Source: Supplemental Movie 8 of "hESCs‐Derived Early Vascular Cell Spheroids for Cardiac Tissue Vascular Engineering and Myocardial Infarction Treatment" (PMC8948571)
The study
The authors 3D-bioprint centimetre-scale cardiac patches from neonatal rat heart muscle cells (cardiomyocytes) in a fibrin-based hydrogel anchored to a plastic frame. Some patches also contain early vascular cells derived from human embryonic stem cells, added as single cells or as spheroids, and the authors test the structure and function of the patches.

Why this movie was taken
It is part of the functional check of the printed tissue. This patch contains neonatal rat cardiomyocytes only, with no human vascular cells; a companion movie shows a patch with vascular cell spheroids. Patches were imaged after 3 weeks in culture; epinephrine (200 nM) had been added after 3 days of culture. The tissue was loaded with the calcium dye Fluo-8 AM (green, brighter when calcium rises) and viewed on an inverted fluorescence microscope. Single panel, screen-recorded at 30 fps; no clock is printed, and whether playback is real time is not stated. Scale bar 100 µm.

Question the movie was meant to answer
How does the calcium signal behave over time and across the field of view in a patch with cardiomyocytes only?

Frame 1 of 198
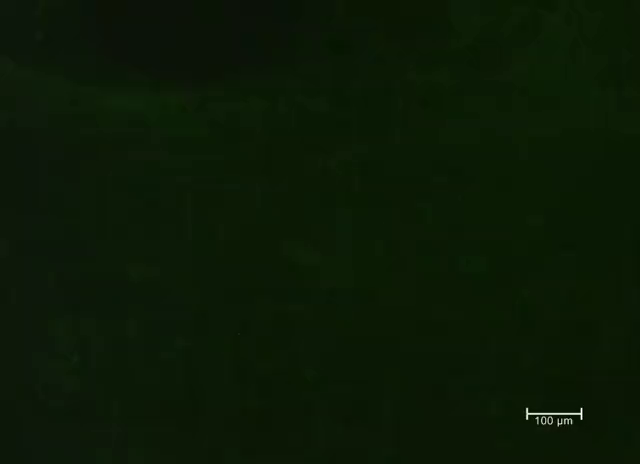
The patch is a printed sheet of neonatal rat cardiomyocytes in a fibrin-based gel, probably with some cardiac fibroblasts carried over from the isolation. In cardiomyocytes generally, an action potential opens L-type calcium channels, and the entering calcium triggers further release from the sarcoplasmic reticulum through ryanodine receptors. The calcium binds troponin to drive contraction, then SERCA and the sodium–calcium exchanger clear it. Neonatal cells can fire spontaneously, and connexin gap junctions pass excitation to neighbours, so a well-coupled tissue should flash as one unit or as a fast wave. Fluo-8 reports this calcium, and the movie asks whether cardiomyocytes alone, after three weeks and earlier epinephrine exposure, still cycle it rhythmically and together.

The tissue now appears to be at rest, with cytosolic calcium low: Fluo-8 is dim across the whole field and no cell or group stands out as firing. A slightly brighter band borders a darker region at the top, which may be a gap or the tissue margin, and faint patches elsewhere probably reflect uneven cell density, dye loading or focus. One dim frame cannot separate diastole between beats from quiescent or poorly loaded tissue; a subsequent rise in signal would settle that.

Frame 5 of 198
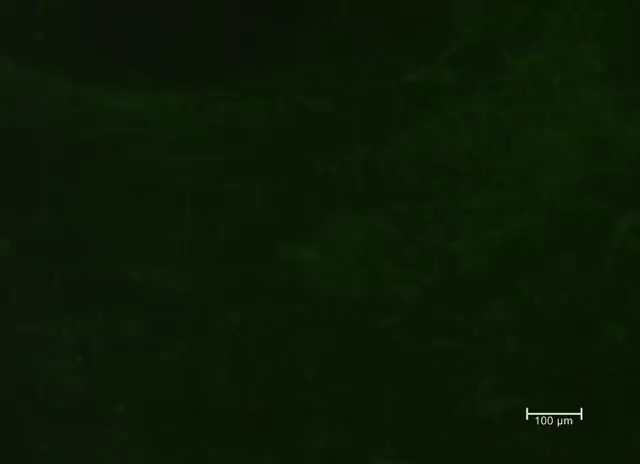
Cardiomyocytes beside the dark gap and in a central patch are already starting a calcium transient, with the cells not yet bright. Fluo-8 climbs over frames 2–5 in one connected territory beside the gap, in the central patch and in a few strands below, while the band bordering the gap and the tissue farther along it barely change.

Some of this climb is video compression filling in detail after a coarse first frame. The brightening is too strong and too confined to that territory to be only that, so it is probably the foot of a real transient, with sarcoplasmic reticulum calcium release under way. In cardiomyocytes generally, calcium-induced release gives a steep upstroke within tens of milliseconds, and coupling through gap junctions carries it on to neighbours. The coarse start hides when release began and which cells led, so synchrony cannot be judged yet.

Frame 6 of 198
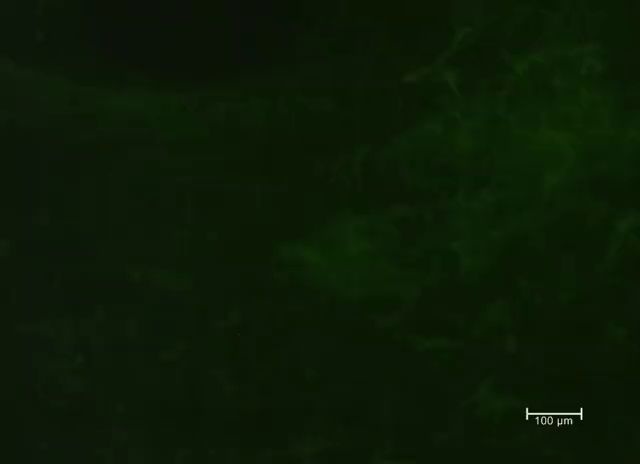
The cardiomyocytes in one part of the patch complete the upstroke of a calcium transient. In a single frame, Fluo-8 steps close to its peak in the tissue to the side of the dark gap and in a patch nearer the middle of the field, and slender, branched cells stand out from the background. The cells brighten rather than merely sharpen, in the same territory that was already climbing, which confirms a real transient.

Patches several hundred micrometres apart brighten within the same frame, too quickly for calcium diffusing from cell to cell. An action potential spreading through gap junctions is the likely trigger, opening L-type channels and releasing sarcoplasmic reticulum calcium almost together. The band along the gap and most of the tissue on the opposite side stay near rest so far. Those regions may be poorly coupled, sparse in cardiomyocytes, weakly loaded or out of focus, or they may simply fire later.

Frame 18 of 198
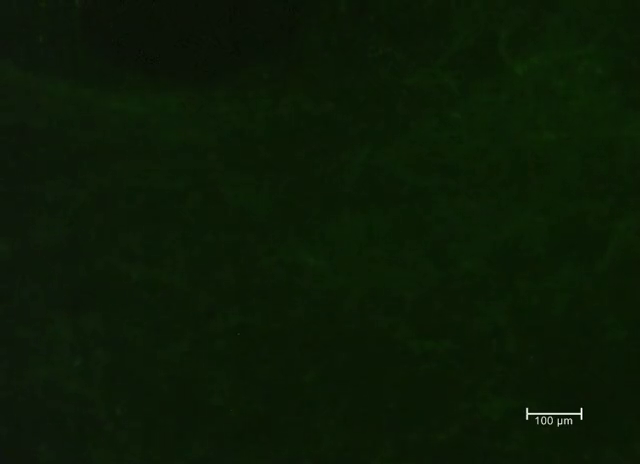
The calcium transient reaches the far side of the patch, while the cells that fired first begin to clear theirs. At frame 8, and more fully by frame 11, faint strands on the far side brighten to a bit under half the rise seen beside the gap. That tissue therefore takes part, two to five frames late, and was not simply silent. Excitation probably travels on through gap junctions into a region with fewer, deeper or more weakly loaded cardiomyocytes. Compression can delay faint changes, so the lag is approximate.

Beside the gap and in the central patch, Fluo-8 holds high to about frames 9–11, then falls gradually. By frame 18 about half the rise remains in the diffuse tissue beside the gap and about a quarter in the central patch, so the patch is still well short of rest. A fast upstroke and a half-decay of about 12 frames (0.4 s if playback is real time) fit rapid sarcoplasmic reticulum release and slower removal, probably mostly by SERCA and the sodium–calcium exchanger, although dye binding can prolong the fall.

Slender cells near the gap lag, keeping about two thirds of their rise, perhaps through slower clearance or heavier dye loading.

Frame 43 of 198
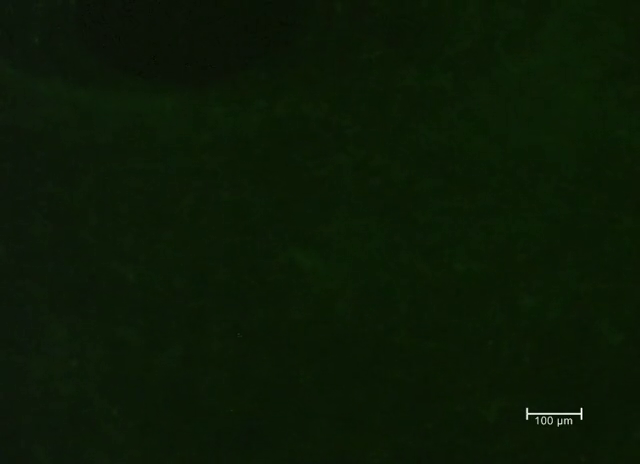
The cardiomyocytes finish clearing their calcium and then stay in diastole, with no second transient in this interval. Fluo-8 keeps falling beside the gap until about frame 31, by when roughly a tenth of the rise remains, then is almost flat and nearly featureless to frame 43. Recovery therefore takes roughly 25 frames from the peak (about 0.8 s if playback is real time). Slow SERCA uptake and sodium–calcium exchange in immature cells could produce this tail, as could buffering by the dye.

The strands that were still bright at frame 18 also fade, so they were late-recovering cells and not permanently bright non-myocytes. The far side, which fired late, also sinks back slowly and reaches rest after the tissue beside the gap has nearly recovered.

The pause implies a slow spontaneous rate, probably set by a pacemaker cell group somewhere in or beyond the field, but one beat cannot establish rhythm.

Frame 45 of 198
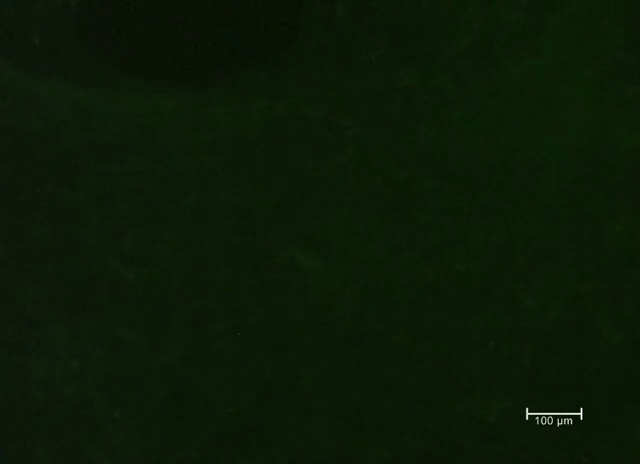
A second beat may be starting in one small group of cardiomyocytes, while the rest of the tissue remains in diastole. Fluo-8 rises slightly at frame 45 in the brightest part of the territory beside the gap, at its outer edge, by about a tenth of a full beat. That is several times the flicker seen at rest. The central patch and the far side do not change, so if this is the foot of a transient, excitation is entering from that edge.

About 40 frames have passed since the first rise, or roughly 1.3 s if playback is real time, which would mean firing at about 45 beats per minute or less. Neonatal rat cardiomyocyte cultures can beat much faster, for example near 130 per minute (PMC3440323), though rates vary widely with temperature, age and dye loading. Elsewhere, SERCA and sodium–calcium exchange are presumably still holding cytosolic calcium low until the depolarisation reaches those cells.

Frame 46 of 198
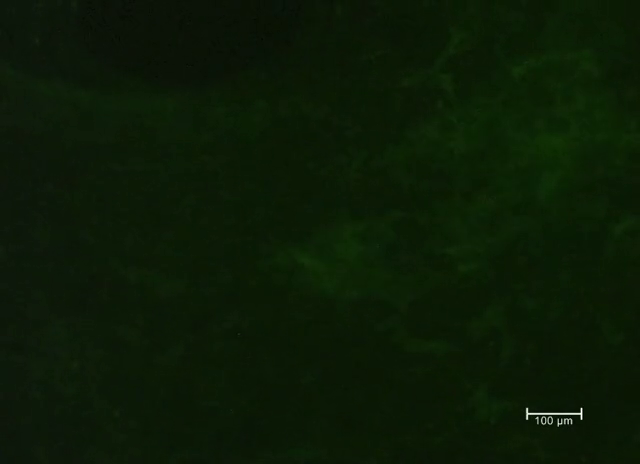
The cardiomyocytes fire a second calcium transient, so the patch is beating repeatedly. Within one frame, Fluo-8 rises fully beside the gap, in the central patch and in strands below it, and branched cells stand out again. The same territory responds as in the first beat, with its patches again rising together. That repeat suggests a stable, electrically coupled network sharing one trigger, probably an action potential carried through gap junctions, rather than cells releasing sarcoplasmic reticulum calcium at random. The slight rise at the outer edge just before is now best read as the foot of this beat, so excitation probably enters from that side.

The two upstrokes lie about 40 frames apart, roughly 1.3 s or 45 beats per minute if playback is real time. One interval cannot show regularity.

On the far side, a few strands nearest the central patch begin to brighten, but most of that tissue and the band along the gap are still at rest. In the first beat the far side also lagged, so the same cells may simply not have fired yet.

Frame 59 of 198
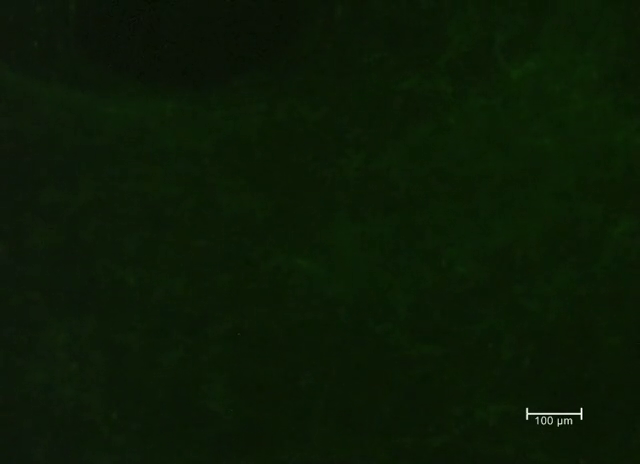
The second transient spreads to the far side, then the cardiomyocytes begin clearing their calcium. Four frames after the upstroke, at frame 50, faint strands across the far side brighten sharply, in much the same places as in the first beat. A repeated lag in the same cells favours a wave of excitation passing from the territory beside the gap, through the central patch, into thinner or dimmer muscle. The band along the gap shows at most a slight change.

The first-firing tissue does not recover uniformly. The central patch begins to fall by about frame 50, whereas the diffuse tissue and slender cells beside the gap stay near their high level to frame 52. By frame 59 about a quarter of the rise remains in the central patch, two fifths in the diffuse tissue and half in the slender cells, so diastole is not yet reached. The first beat took a similar course, so release and removal look repeatable. The sarcoplasmic reticulum probably refills through SERCA with each cycle, with the sodium–calcium exchanger expelling the rest. Slower removal, heavier dye loading or sharper focus could explain the lagging cells.

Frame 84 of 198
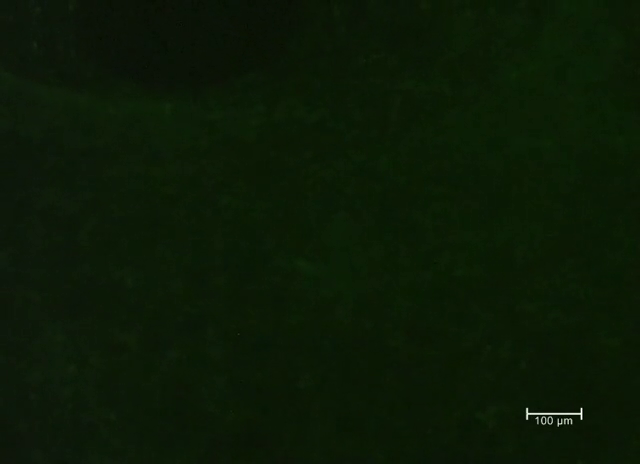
The cardiomyocytes finish removing the calcium from their second beat and settle into diastole, with no third transient yet. Fluo-8 keeps slipping downward beside the gap, and the last slender cells there blend into the background by about frame 67–71, after which the tissue stays flat to frame 84. That tail again lasts roughly 25 frames from the upstroke, matching the first beat. The cells that lagged have now recovered twice, which supports slow clearance or heavier dye loading over a sustained calcium overload.

Return to a similar resting level suggests that SERCA and the sodium–calcium exchanger together balance each beat's calcium entry and release, so none visibly accumulates.

Thirty-eight frames have passed since the second upstroke, so the pause is already nearly as long as the first 40-frame interval. If a steady pacemaker drives this tissue, the next transient should come within a few frames; a much later one would indicate irregular firing.

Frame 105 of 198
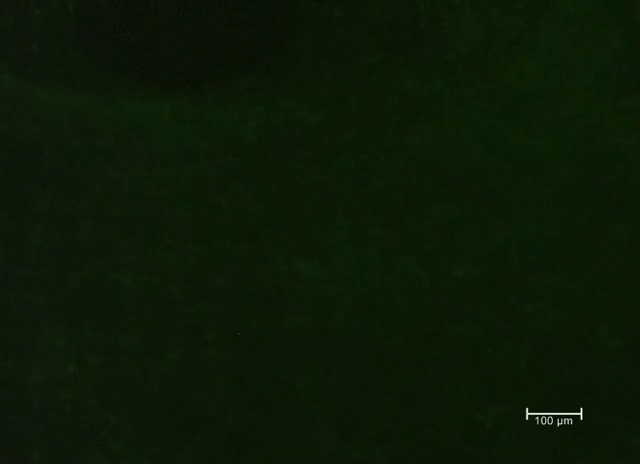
The cardiomyocytes stay in diastole when a third beat was due, so this patch is not firing at a steady rate. Fluo-8 remains at rest beside the gap, in the central patch and on the far side, with only flicker-sized changes in texture. A transient lasting roughly 25 frames, like the first two, would have been hard to miss here.

At least 59 frames have now passed since the second upstroke, against 40 between the first two (about 2 s versus 1.3 s if playback is real time). That weakens the steady pacemaker I offered as a possibility at frame 84. A pacemaker group may be depolarising slowly and variably, or it may have fired without its impulse reaching this territory; Fluo-8 here cannot separate these.

The flat baseline argues against calcium overload or visible local release filling the pause. Cytosolic calcium stays low, so clearance appears to hold while the trigger is missing.

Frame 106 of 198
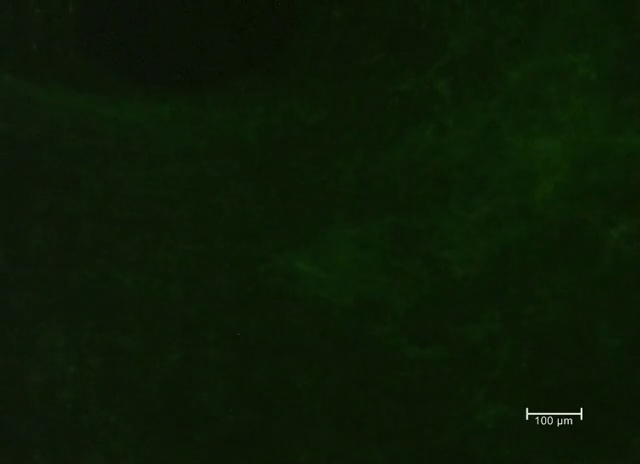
The cardiomyocytes fire a third calcium transient, late but in the same territory as before. Within one frame, Fluo-8 rises in the tissue beside the gap, in the central patch with its slender bright cell, and in strands below. The shared onset after a long pause again points to an action potential spreading through coupled cells rather than independent sarcoplasmic reticulum release. No early rise at the outer edge is caught this time, so this upstroke says nothing about where it began.

The upstroke comes 60 frames after the second, against about 40 for the previous interval (2 s versus 1.3 s if playback is real time), so the beat is irregular here. One blocked impulse from a steady 40-frame pacemaker would give about 80 frames, which makes that version of my conduction-failure idea unlikely. A pacemaker group reaching threshold at variable times fits more simply, although a faster source with variable block could also produce 40 and 60.

Most of the far side is still near rest at this frame. It was at a similar stage in the two earlier beats, where it fired a few frames late.

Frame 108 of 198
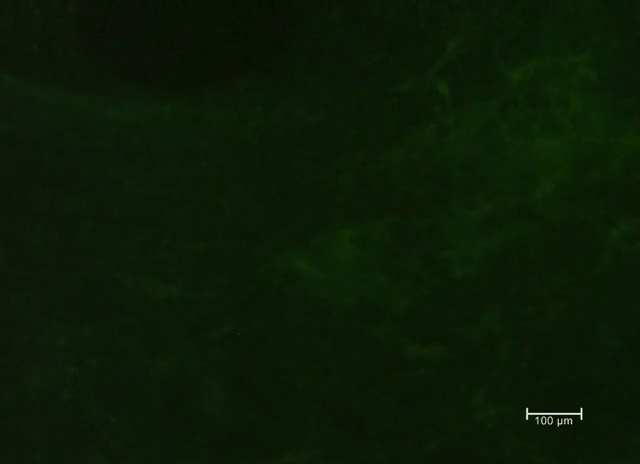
The cardiomyocytes are still raising cytosolic calcium in the third beat, so frame 106 caught an early stage of this transient, not its peak. Fluo-8 holds almost level through frame 107, at about four fifths of the full rise, then steps up at frame 108 beside the gap, in the central patch and in the strands below, where slender, branched cells stand out more clearly. Further release from the sarcoplasmic reticulum, probably with some cells recruited slightly later, would explain this. The pause before the step may instead come from a camera slower than the 30 fps screen recording, so I would not read it as two separate releases.

The responding patches strengthen together again, which keeps a shared electrical trigger the best explanation. Faint strands now also brighten on the far side of the central patch, mainly those level with it and below, two frames after the main upstroke. The far-side strands under the band along the gap are still near rest. This order suggests that excitation leaves the central patch through the nearer muscle first.

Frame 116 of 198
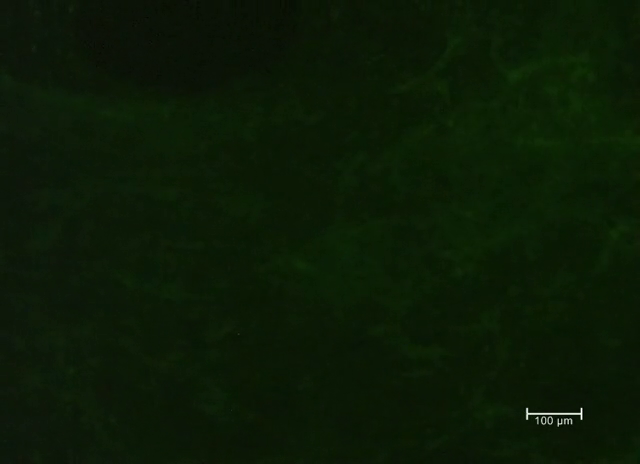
The third transient spans the whole coupled field before the first-firing cardiomyocytes begin clearing calcium. The far-side strands under the band along the gap brighten sharply at frame 110, after the far strands lower down, so the wave again arrives there about four frames late. Beside the gap and in the central patch, Fluo-8 stays near its high level from frame 108 to about 112, then drops over frames 113–116.

Recovery is ordered too. By frame 116 the central patch has lost about half its rise and the diffuse tissue beside the gap about a quarter, while slender cells near the gap have lost only a tenth and stand out as the haze around them falls. The far side, having fired last, is also still high. Differences in SERCA and sodium–calcium exchange, dye loading or focus could all contribute to the slender cells' lag.

The high phase lasts about seven frames from the upstroke, as in the second beat, so the longer rest before this beat has not visibly prolonged the transient.

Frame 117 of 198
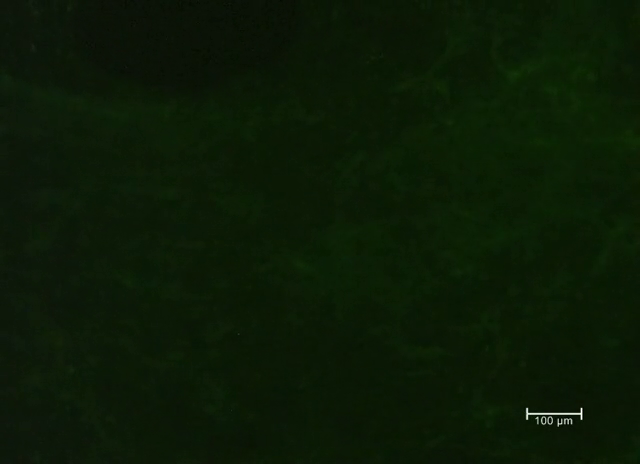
The cardiomyocytes keep clearing calcium from the third beat, and the slender cells beside the gap that had been lagging now join the decline. In one frame, Fluo-8 falls along their long processes, which begin to merge with the surrounding tissue, while a few short segments stay faintly bright. Their lag behind the diffuse signal is therefore only a few frames here, which fits somewhat slower SERCA and sodium–calcium exchange or heavier dye loading rather than a separate late release.

The drop is probably less abrupt in the cells than it looks, since a camera slower than the recording, or compression, could turn a smooth decay into steps and blur fine strands.

The central patch also steps down, to under half its rise, and the far-side strands begin to fall as well. Clearance is thus under way across the field, including the cells that fired last.

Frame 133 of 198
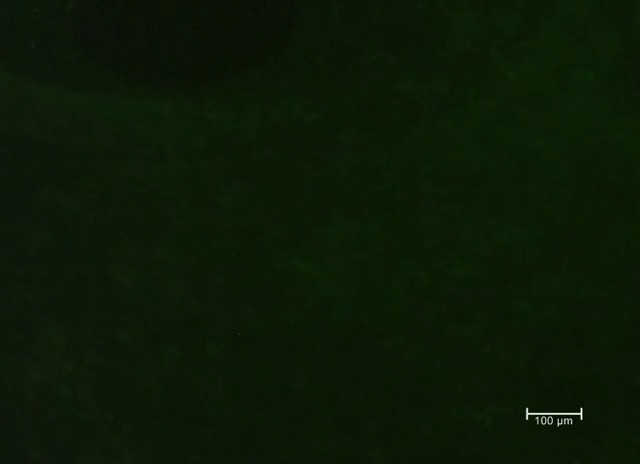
The cardiomyocytes finish clearing the calcium from their third beat and return to diastole, without a fourth transient yet. Fluo-8 falls fastest between frames 117 and 122, as the slender cells beside the gap and the strands below the central patch blend into the background. It then slips down slowly to near rest by about frames 128–133. Only a faint spot beside the gap and a slender cell in the central patch remain traceable at frame 133, probably from heavier dye loading or sharper focus.

Recovery again takes roughly 25 frames from the upstroke, much like the earlier beats. The longer pause before this beat therefore did not clearly prolong it, and SERCA and sodium–calcium exchange probably cleared the load at their usual pace.

The faint strands on the far side fade over the same interval, to less than a quarter of their rise by about frame 125. Rising just after the main upstroke and falling with its decay, they belong to this beat, so the far side holds some responsive, coupled cells.

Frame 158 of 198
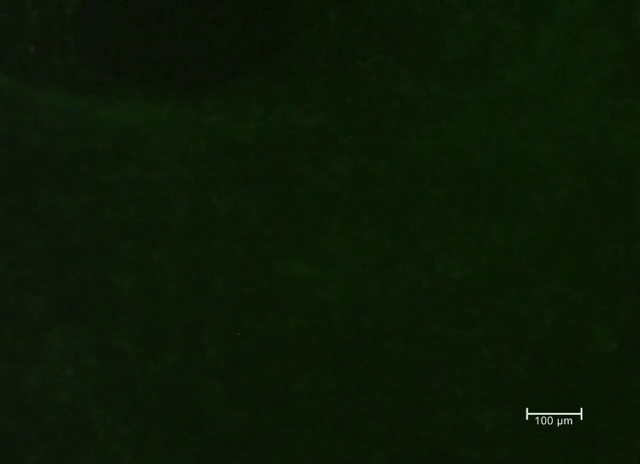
The cardiomyocytes stay in diastole, and no fourth transient appears. Fluo-8 slips slightly lower beside the gap and in the central patch, probably the last of the third beat's clearance by SERCA and sodium–calcium exchange, although mild dye bleaching could look the same. The slender cell in the central patch fades almost into its surroundings.

Fifty-two frames have now passed since the third upstroke, so the 40-frame interval has not returned and the first interval may be the unusual one. If the pacemaker group has slowed to a roughly 60-frame rhythm, the next beat should come near frame 166. A 20-frame source with variable block would also allow that time, so a beat there would not separate the two ideas.

The far side also stays quiet through this rest, with only flicker in its faint strands. It shows no beats of its own between those of the main territory, which supports one shared trigger and argues against a separate pacemaker there.

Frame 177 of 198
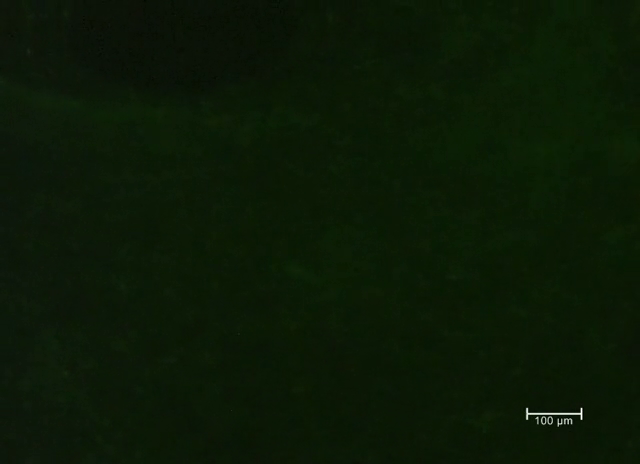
A fourth beat seems to be starting at the outer edge of the territory beside the gap, after the longest pause in the movie. At frames 176–177, Fluo-8 rises there by about a sixth of a full beat, well above the flicker at rest, while the central patch and the far side stay at their resting level. A similar local rise came just before the second beat. Both suggest that excitation reaches the field from that side, from a pacemaker group at or beyond its edge, with the cells there releasing sarcoplasmic reticulum calcium first.

Some 70 frames have passed since the third upstroke, after intervals of about 40 and 60 (2.3 s, against 1.3 and 2 s, if playback is real time). The roughly 60-frame rhythm I suggested at frame 158 therefore fails. The lengthening gaps could reflect a pacemaker group slowing, perhaps from cooling, light exposure or dye buffering, but three intervals cannot separate a trend from irregularity. Variable block of a faster source also remains possible.

Acute epinephrine normally speeds beating through beta-adrenergic receptors. No such drive is evident here, and after weeks the drug has probably degraded or the receptors desensitised.

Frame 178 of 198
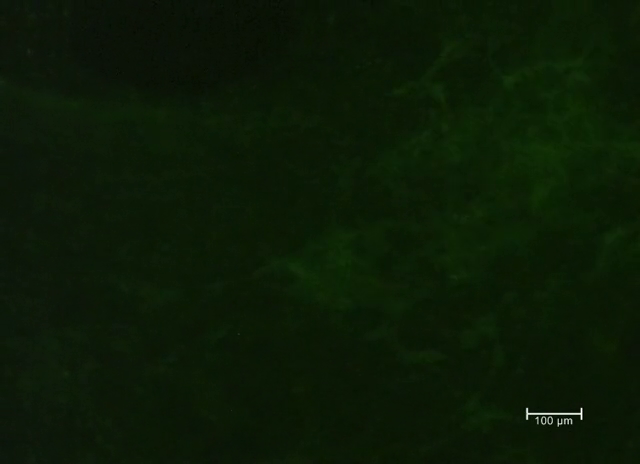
The cardiomyocytes fire a fourth calcium transient, ending the longest pause of the movie. Within one frame, Fluo-8 rises fully beside the gap, in the central patch and in the strands below it, and slender branched cells reappear near the gap. The early rise at the outer edge was therefore the foot of this beat, and activity has since spread over some 700 µm. An action potential spreading through gap junctions, then triggering sarcoplasmic reticulum release, remains the likely cause.

This upstroke comes 70–72 frames after the third, following intervals of about 40 and 60 (2.4 s after 1.3 and 2 s, if playback is real time). A fixed 20-frame source with dropped impulses would give 60 or 80, so that version of my block idea now fits poorly. A pacemaker group that is slowing or firing variably fits better, but three intervals cannot separate those.

Strands on the far side level with the central patch and below brighten in the same frame, while those under the band along the gap have barely begun to rise. The far side again seems to be entered from its lower part first.

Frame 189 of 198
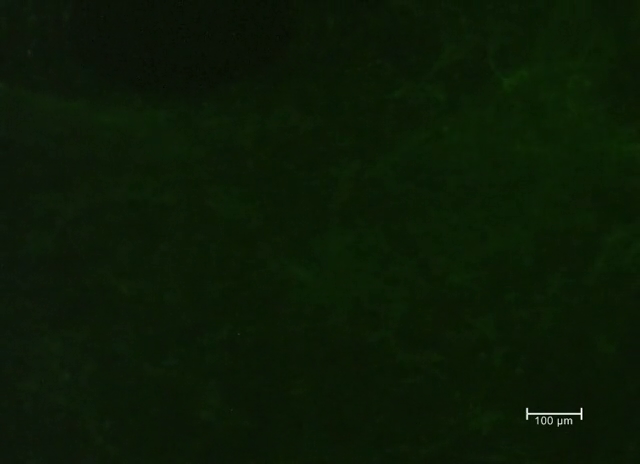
The fourth beat completes its spread, and the cardiomyocytes are about half-way through clearing its calcium. The far-side strands under the band along the gap brighten sharply at frame 182, four frames after the main upstroke, as they did in the second and third beats. From the first rise at the outer edge, the activity has crossed roughly 0.9 mm in about six frames (0.2 s if playback is real time). Neonatal rat monolayers conduct at about 19 cm/s (PMC5431527), which would take only some 5 ms, so conduction into this tissue may be much slower or the far cells may respond late. A slow camera and compression could exaggerate the delay.

Beside the gap, Fluo-8 holds near its high level to about frame 184, then falls. By frame 189 about a third of the rise remains in the central patch, half in the diffuse tissue and rather more in the slender cells, one short segment of which stays brightest. High phase and decay run much as before even after the longest pause, so removal, probably by SERCA and the sodium–calcium exchanger, keeps its pace. What varies in this tissue is when a beat starts, more than how its calcium is handled.

